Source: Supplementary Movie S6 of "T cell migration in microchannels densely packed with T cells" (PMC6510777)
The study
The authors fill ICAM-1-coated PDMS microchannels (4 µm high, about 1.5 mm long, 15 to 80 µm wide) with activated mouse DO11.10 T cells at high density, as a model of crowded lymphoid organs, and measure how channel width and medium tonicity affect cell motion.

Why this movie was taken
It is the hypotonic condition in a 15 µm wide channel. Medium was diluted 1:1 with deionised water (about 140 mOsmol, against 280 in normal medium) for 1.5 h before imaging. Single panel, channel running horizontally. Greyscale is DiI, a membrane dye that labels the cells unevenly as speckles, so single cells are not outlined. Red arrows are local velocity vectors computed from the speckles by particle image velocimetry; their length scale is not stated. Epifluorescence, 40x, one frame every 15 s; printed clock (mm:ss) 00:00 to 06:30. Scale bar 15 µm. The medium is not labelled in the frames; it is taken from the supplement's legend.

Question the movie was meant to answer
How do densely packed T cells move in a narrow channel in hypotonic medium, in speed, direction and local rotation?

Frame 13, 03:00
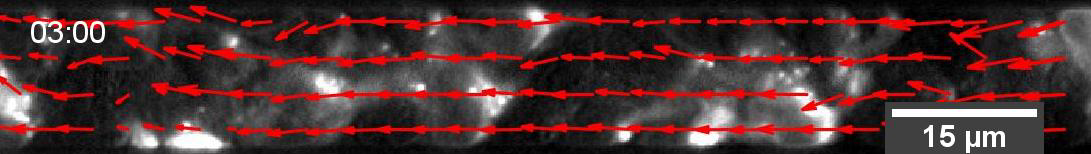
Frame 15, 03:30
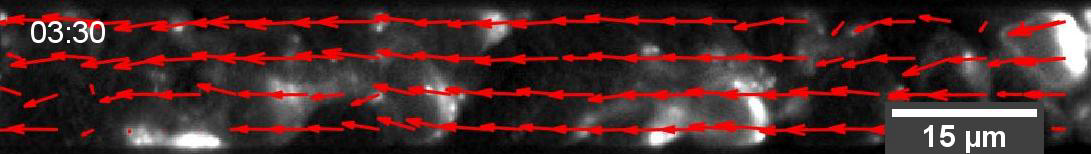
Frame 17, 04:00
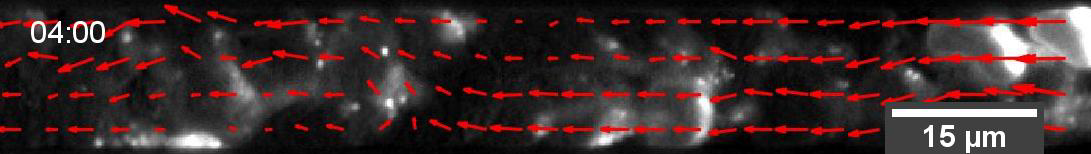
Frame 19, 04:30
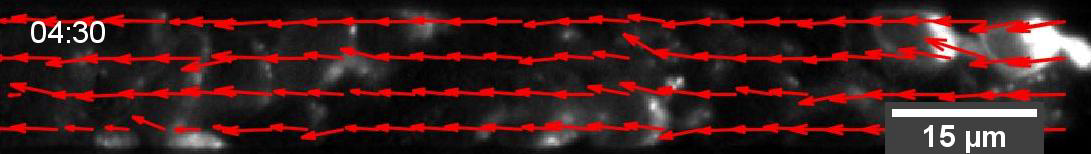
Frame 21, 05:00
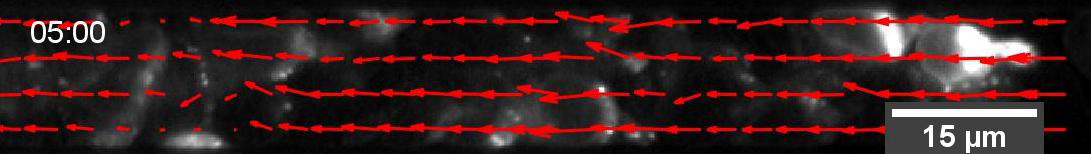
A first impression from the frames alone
Shear across the column reverses: the free-wall lane becomes the slow lane and the column compacts upstream. Early notes found the wall opposite the anchor leading, as drag from the anchor would predict. Seen, by eye: the spot that rides the opposite wall for the whole movie moves at about 12-13 µm/min around 01:30-02:30 but only about 8 µm/min on average from 02:45 to 06:30, while the curved rear on the anchor side averages about 11 µm/min. Their axial separation closes by roughly 12 µm. The bright pair on the same wall as the slow spot also gains about 5 µm on it between 04:30 and 06:30. Inference: a slow, minutes-long density increase (a developing traffic jam) or a slow crawler sets the lane speed, with the lanes slipping past each other. Drag from the anchor on its own wall does not explain this sign of shear. The usual view of one steady column hides it because frame-to-frame speeds stay similar.

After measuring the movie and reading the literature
Local slow patch, not lane-wide shear
In one narrow channel packed with T cells moving the same way, one stretch of cells along one wall fell about 12 µm back relative to cells following on the other wall, but the rest of that wall's lane did not slow and no traffic jam was shown.

Three limits first. This is one event in one channel. Density and single-cell outlines, needed to test a jam or name a slow cell, cannot be measured from this movie. And a test of whether the two lanes compensate each other came out unproven.

T cells here form a stream about two cells wide, all moving left past a bright object fixed to the lower wall. The first reader saw a spot on the free wall slow while a curved rear on the anchor side closed on it, and inferred that shear had reversed across the column and that it was compacting.

The numbers hold. The spot can be followed in 27 of 27 frames. It moved at 12.6 µm/min in frames 7-11 and 8.2 in frames 12-27; the rear averaged 11.5; they closed by 12.1 µm; the bright pair gained 5.0 µm. The 12.6 was a burst: frames 1-12 averaged 10.3.

The lane-wide claim does not hold. With arrows and labels masked (synthetic control passed), the free wall was slower in only 3 of 8 windows in frames 12-27, one of them reaching 2 SE. Beside and just upstream of the anchor it stayed about 4 µm/min faster, the sign drag predicts. On a second grid no negative window passed 2 SE.

The slowing is local. Other free-wall spots from 0 to 38 µm behind moved at 7.2-8.6 µm/min in 6 of 6 tracks; 2 of 2 ahead and 4 of 5 farther behind moved at 10.1-12.2; one moved at 8.1. Anchor-side spots were faster than the spot in 6 of 6 tracks, two only slightly. Spot-centred correlation agrees. Against this, the spot merely kept pace with its nearest anchor-side neighbour during frames 1-17.

So a slow stretch of one lane is being gained on by cells on the other wall. Why it is slow is untested. A jam is not shown: mean speed does not fall steadily toward the spot, but it is not flat (8.1-10.2), so a jam is unlikely rather than excluded.

Lane differences also pass 2 SE in S1 (2 of 6 windows) and S8 (4 of 6; opposite directions), so nothing ties this to hypotonic medium.

The paper calls the narrow profile flat, but Y = |y|/W folds both walls together; local shear enters only as pooled vorticity. Supplementary figures could not be opened. The nearest other paper opened concerns carcinoma strands.

One caution: S6 averages 9.8 µm/min, above every hypotonic 15 µm channel in Fig 6A.

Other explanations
1. Lane-wide reversal of shear (reader's title): FOR, the tracked pair of features. AGAINST, 5 of 8 windows are not negative and the free wall stays about 4 µm/min faster beside and just upstream of the anchor. About 5%.
2. Traffic jam / rising density: FOR, gaps behind the spot shrink, the slow segment spans up to 38 µm, and faster free-wall cells arrive from behind. AGAINST, the three-lane mean speed shows no steady fall toward the spot (8.8 at x 425 against 9.3 at x 625). This is a weak test: it is not flat either (8.1-10.2), and density was not and cannot be measured without a nuclear label. About 15%; not excluded.
3. Anchor drag: FOR, the anchor wall is slowest at the anchor (6.1 at x 125), the predicted sign. AGAINST, it gives the wrong sign for the slow segment unless flow is diverted upstream, untested. About 7% as sole cause; likely a contributor near the anchor.
4. Shape change or rotation of labelled cells: FOR, the rear turns oblique after frame 22 and the spot moves inward at 26-27. AGAINST, slow from frame 12; both ends of the rear agree (11.5, 12.0). About 5%.
5. Mistracking, arrow overlay or display dimming (brightness drops near frame 18): AGAINST, continuous tracks and the synthetic control. About 3%.

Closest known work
PMC6510777 (opened; source, the nearest): same cells, channels and PIV; collective one-way motion, folded flat profile, non-zero vorticity. What is left: one unfolded, minutes-long example of local slip between wall lanes.
PMC12410839 (opened by keyword passages): carcinoma strands in microchannels; unequal self-propulsion, fluid rearrangement, dissociation. Differs: adherent cells, chemotaxis, rupture rather than passing.
PMC4865483 (opened by keyword passages): review of fast T cell migration in packed lymph node. Differs: no channel lanes.
PMC11923915, PMC10499792 (search openings only, not opened): confined collective motion of other cells.
Seven searches found no description of minutes-long wall-lane slip in packed T cells; a limited, title-and-abstract search.

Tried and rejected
Compensation between lanes (claimed in my first draft): came out unproven. The three-lane mean is not flat (8.1 to 10.2 µm/min, SE 0.2-0.4). Shuffling windows within each lane gave p = 0.21, 0.08, 0.09 at three correlation thresholds, and 0.09, 0.05, 0.08 for x of 325 px and above; top-bottom correlation ranged from -0.07 to -0.56 across x, and -0.32 to -0.40 per window and frame. Suggestive, not significant.
'S1 shows slip of both signs' (first draft): narrowed. With errors, only the two positive windows pass 2 SE; the -6.1 has SE 3.5.
Two-lane split: smaller lane differences than three lanes.
Four-lane kymographs: slopes differ locally, no lane-wide break.
Nearest-neighbour comparison (spot against rear 1, frames 1-17): separation wandered -4.6 to -10.3 µm without trend; rear 1 lost after 17.
A plot of all tracks failed on a colour error; tracks were checked on spot-centred strips instead.
Supplement pages could not be shown.

